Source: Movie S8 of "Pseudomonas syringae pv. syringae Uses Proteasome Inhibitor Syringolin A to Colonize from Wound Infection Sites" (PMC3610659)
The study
The authors infect leaves of the wild tobacco Nicotiana benthamiana with GFP-expressing bacteria, either wild type or mutants that cannot make syringolin A, a proteasome inhibitor. They compare how the strains behave in the leaf.

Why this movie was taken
It is one of a set of confocal movies comparing bacterial motility between strains in different settings. Here a leaf was infiltrated with ΔsylC-GFP bacteria (syringolin A-deficient strain B728a) at 10^5 bacteria/mL and cut at 24 h after infiltration. The exudate leaking from the cut through infected tissue was filmed. Green is GFP in the bacteria. Red is not explained for this movie; in companion movies it is chloroplasts. Single panel, 26 frames over a stated 100 s (about 4 s per frame if evenly spaced). The caption gives the frame as 512×512 µm, but the paper says bacteria are 1–2 µm long, so 512 may be pixels and the scale is uncertain. No clock or scale bar.

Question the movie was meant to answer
What is the motility of these bacteria in the exudate, if any?

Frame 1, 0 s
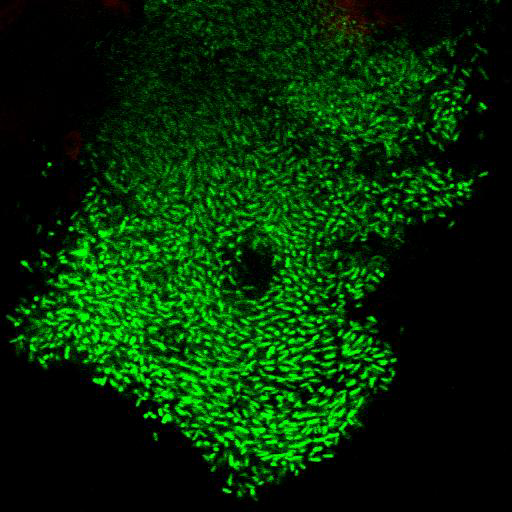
The system is a population of *Pseudomonas syringae* that has multiplied in the leaf apoplast, the wet space between plant cells, and is leaking from a cut. There the bacteria feed on plant solutes and use type III effectors to suppress immunity. As known from other work, *P. syringae* swims with polar flagella and can swarm collectively over wet surfaces. These ΔsylC cells lack syringolin A, which blocks the host proteasome and so weakens plant defence. The movie asks whether they still move once released into exudate; the toxin's target is in the plant, so losing it need not disable the flagella.

At the start, the bacteria form a dense, lobed mass with a fairly sharp edge and few outlying cells. Neighbouring rods lie side by side in aligned patches, probably from crowding, growth or flow out of the cut; a matrix could also hold them, but none is labelled. Rods near the margin are crisp, hinting that they are not swimming fast, though one frame cannot establish motility. The dimmer region probably lies out of focus, and the faint patches beside it may be chloroplasts. Taking cells as 1–2 µm long, the field is under about 100 µm wide, so swimmers should visibly rearrange between frames.

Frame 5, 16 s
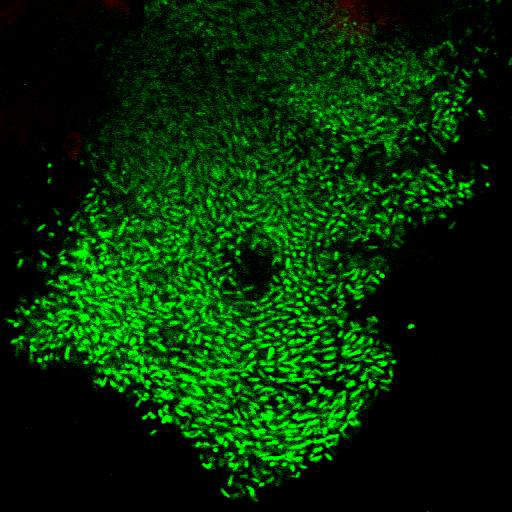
The ΔsylC bacteria stay packed in place, and neither swimming nor collective swarming is evident over these 16 s. In the interior, the same rods, including one conspicuously thick cell lying across its neighbours, keep their positions and orientations, and the mass neither spreads nor streams. A free rod this small should wander a few micrometres by Brownian motion in that time, so the packed cells are probably held by crowding, adhesion or an unlabelled matrix. Crowding alone could also stall cells with working flagella.

Loose cells at the margin are the fairer test. Some shift or turn by about a cell length, and one isolated cell off the lobed edge drifts outward about that far while coming into focus. Thermal jostling or weak exudate flow could explain this. Swimming pseudomonads typically cover tens of micrometres per second, so sustained swimming would have carried these cells far away. Rare swimmers crossing between frames could still be missed.

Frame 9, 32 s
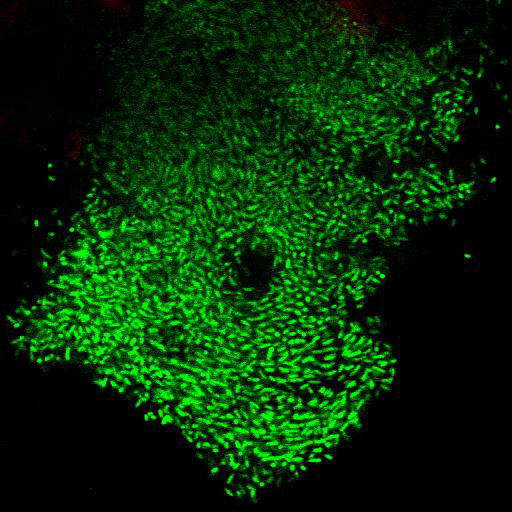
The ΔsylC bacteria still neither swarm nor disperse. By 32 s the packed rods, including the thick landmark cell, hold nearly the same places and angles, and the lobed edge has not advanced by more than a small fraction of a cell length. Because whole neighbourhoods keep their arrangement, the cells are probably jammed or stuck together; flagella turning without effect would look the same.

The loose cells are freer. The isolated cell off the lobed edge is still bright at 20 s, dims sharply at 24 s without moving far, and has left the focal plane by 28 s. In that same frame a cell appears about nine cell lengths farther out, and it moves only about half a cell length by 32 s. It could be the same cell, which would have travelled much farther in 4 s than Brownian motion readily explains, or a different one entering focus; the fading in place just before favours a different cell. Other marginal cells turn, shift by about a cell length, or come and go from focus, consistent with thermal jostling or weak flow. No cell shows a sustained swimming track, though brief runs between frames remain possible.

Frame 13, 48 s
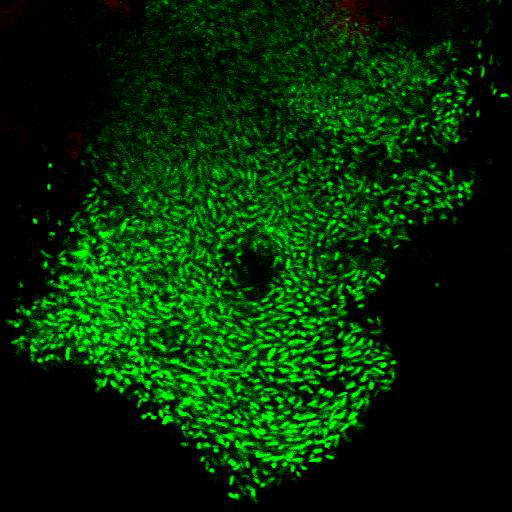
The ΔsylC bacteria remain a cohesive, nearly static aggregate through 48 s. The thick landmark cell rocks slightly but stays among the same neighbours, and no rods move into the cell-free gap in the interior. The whole mass has crept only about a fifth of a cell length, with neighbourhoods intact, so neither swarming nor appreciable streaming is carrying cells away; slow flow or drift of the sample would explain so small a shared shift.

The loose cells now separate turning from travel. On the flank opposite the lobed edge, one rod reorients repeatedly yet ends almost where it began, and another turns and shifts by about a cell length beside a neighbour that stays put. Rotation without travel fits Brownian jostling, perhaps with weak attachment, better than swimming.

The isolated cell off the lobed edge stays within about a cell length from 32 to 40 s, still clearly in focus, and is gone at 44 s. In that frame a very faint signal appears about five cell lengths away, closer to the mass, and by 48 s it is a distinct cell. If it is the same cell, it reversed its earlier outward displacement, which argues against steady outflow and leaves a brief swim possible; equally, another cell may have drifted into focus. Flagellar function remains untested in the packed cells.

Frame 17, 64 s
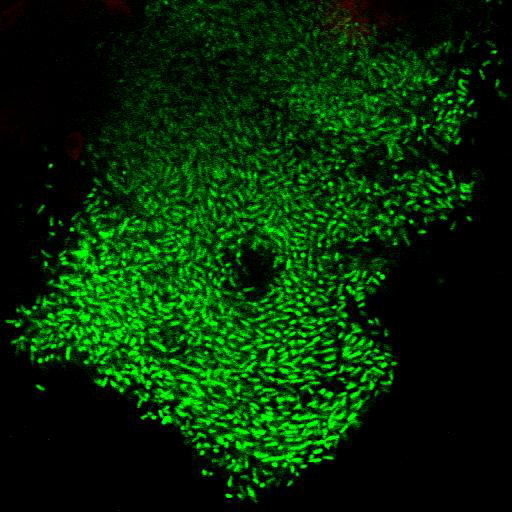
The ΔsylC bacteria still show no swarming or sustained swimming: through 64 s the packed rods, including the thick landmark cell, keep their neighbours, and the interior gap stays open. This persistence favours cells wedged or stuck together over a loose suspension, though it cannot distinguish adhesion from crowding.

The isolated cell off the lobed edge gives the clearest free-cell evidence so far. From 48 to 64 s a cell there brightens, changes its apparent outline and fades again, yet stays within about a cell length. It is probably rocking and moving slightly through the focal plane, as expected from Brownian motion, perhaps with weak tethering. This makes it more likely that the earlier jumps were different cells coming into focus, though a brief swim is not excluded.

On the opposite flank, a cell faintly visible at 60 s is bright by 64 s, little displaced, so it probably rose into focus rather than swimming out of the mass. Other marginal rods mostly turn or shift slightly.

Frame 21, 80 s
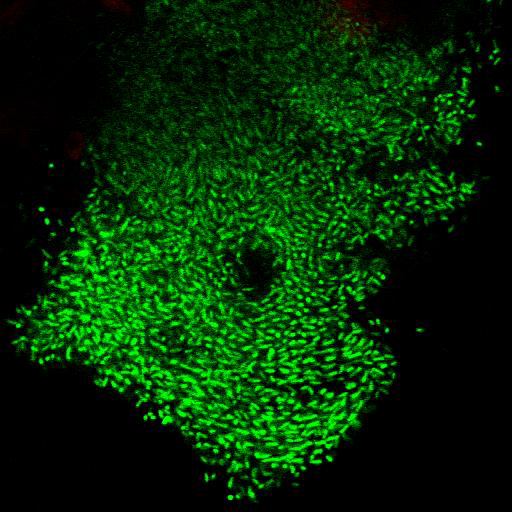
The ΔsylC bacteria stay jammed in place through 80 s, with no swarming, streaming or sustained swimming. The thick landmark cell still lies across the same neighbours, and the lobed edge and interior gap are essentially unchanged.

The loose cells again turn and change depth more than they travel. Off the lobed edge, the faint cell of 64 s is gone by 68 s, when another faint signal appears about five cell lengths away. Identity is lost there, so a short run remains possible, but the cell at the new site then brightens and swings to a new angle by 80 s within about one cell length. On the opposite flank, the cell that was bright at 64 s fades where it lies and is gone by 72 s, supporting movement through the focal plane over a swim.

Brownian jostling, perhaps with weak tethering, probably explains most of this. Whether these cells have working flagella that are idle or obstructed remains unresolved.

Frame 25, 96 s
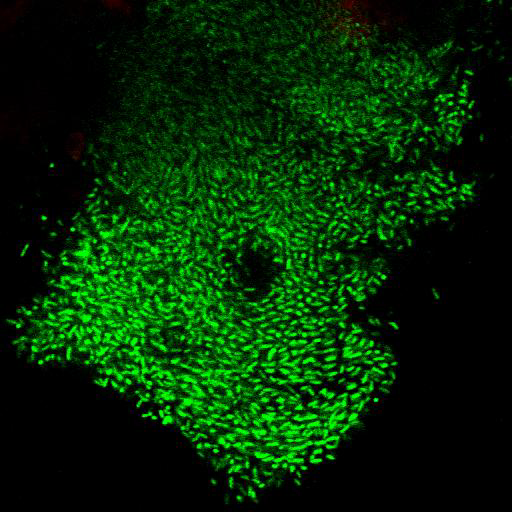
The ΔsylC bacteria end this interval as they began: packed, non-swarming and without a sustained swimming track. The thick landmark cell and its neighbours stay together and the interior gap remains open. Since the start the mass has crept by about a quarter of a cell length, and by up to half a cell length where its upper lobe thins out, but it moves as one sheet, so nothing like collective streaming has developed over about 96 s.

Loose cells still turn more than they travel. On the flank opposite the lobed edge, a long rod comes into focus by 88 s and swings steeply by 96 s within about one cell length; its length suggests a cell nearing division or two joined daughters. Beside the lobed edge, a marginal rod turns and edges outward about one cell length.

Farther out, two cells can now be told apart. At 84 and 88 s the isolated cell fades where it lies while a second, fainter signal is already visible about four cell lengths away; that second cell then brightens by 96 s, about a cell length from where a cell lay at 48–64 s. Here at least, disappearance and reappearance is one cell leaving focus as another enters, not a swim.

Brownian jostling and weak drift, perhaps with tethering, probably suffice. Linking this immobility to missing syringolin A requires wild-type bacteria in comparable exudate, since crowding or adhesion could also hide working flagella.

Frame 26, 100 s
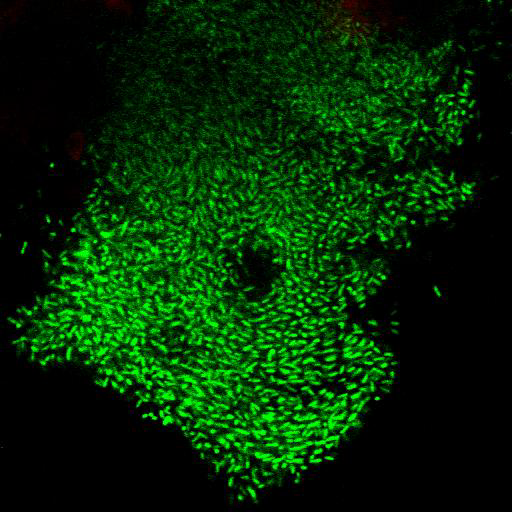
The ΔsylC bacteria finish the movie still packed, with no swarming or sustained swimming track over the full 100 s. In this last step the thick landmark cell keeps its place, a rod at the rim of the interior gap tilts only slightly, and the lobed edge does not advance.

The isolated cell beyond the lobed edge brightens but barely shifts, so it is probably moving in depth or rocking, perhaps weakly tethered. The steeply turned rod on the opposite flank also stays within a fraction of its length. Beside the lobed edge, the marginal rod gives way to two short signals, either a neighbour entering focus or one cell moving during the scan; division cannot be inferred from a single step.

Brownian jostling probably explains most of the movement. At about 4 s per frame, fast swimmers could leave the field unseen, so the movie supports little detectable motility, not loss of flagellar function or its cause.

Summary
ΔsylC *P. syringae* that grew in the infected leaf leaked from the cut as a dense mass of rods, already packed at 0 s. In the exudate, flagellar swimming would scatter cells, while crowding, adhesion or an unlabelled matrix would hold them. Holding dominated. From 0 to 100 s the packed rods kept their neighbours and angles and the interior gap stayed open; the mass crept as one sheet, by about a quarter of a cell length and at most about half. Loose marginal cells were freer, mostly turning, shifting up to about a cell length or changing depth, as Brownian motion predicts: about seven in ten could be found within one cell length of their place 4 s later, against one in ten by chance. Beyond the lobed edge, isolated cells vanished while others appeared four to nine cell lengths away (24–28, 40–44, 64–68 and 84–92 s). At 84–88 s both cells were visible together, so that case was two cells changing focus, not a swim; the earlier three are probably similar, but brief runs remain possible. Syringolin A is known to act irreversibly on the eukaryotic proteasome [PMC2773804], so its absence need not impair the flagella themselves. Any effect on motility could be indirect, through the host or bacterial regulation; this movie cannot tell.

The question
The ΔsylC bacteria show little detectable motility in the exudate: no swarming, streaming or sustained swimming track. The movie answers partly. The 0, 32, 64, 80 and 100 s frames show a nearly stationary mass, and marginal cells at 48–64 and 88–100 s reorient without travelling far. However, swimmers covering tens of micrometres per second, as in *P. putida* [PMC9765564], could cross the field between frames about 4 s apart, and packed cells may have working but obstructed flagella. The uncertain scale also prevents a reliable speed. The companion movies urge caution about cause. The same mutant in a culture droplet rearranges almost completely within 2 s, so it is not inherently confined, although droplet flow may contribute. In the companion wild-type exudate, the bacteria are far sparser, yet most loose cells there are also found within a cell length 4 s later once drift is removed. Packed wild-type colonies inside the leaf are static too. Attributing immobility to missing syringolin A therefore needs wild-type and complemented strains at matching density, filmed faster, with a non-flagellated control.

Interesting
First, the mass keeps its shape and open gap in liquid and creeps as one sheet, suggesting cohesion by a matrix or trapping by plant debris. In Arabidopsis leaves, aggregates of a related *P. syringae* colocalize with polysaccharides and extracellular DNA [PMC10799205]. Confidence is moderate for cohesion, low for its cause. Matrix stains, polymer-deficient mutants and gentle dilution would test it.

Second, one rounded cell near a chloroplast-like patch, and several loose cells on the same flank, stay within a fraction of a cell length for all 100 s while other loose cells come and go. They drift slightly with the patch and with the mass, so they are probably attached to something in the sample, not necessarily to the patch. Confidence is moderate for attachment, low for what holds them. Fast z-stacks and flagellum or pilus mutants could test this.

Third, neighbouring rods align in patches whose direction changes across the mass. Growth in a confined space, packing or outflow could create this order. Confidence is high for alignment, low for origin. Imaging intact leaves before and during cutting, then measuring orientation, would separate these.

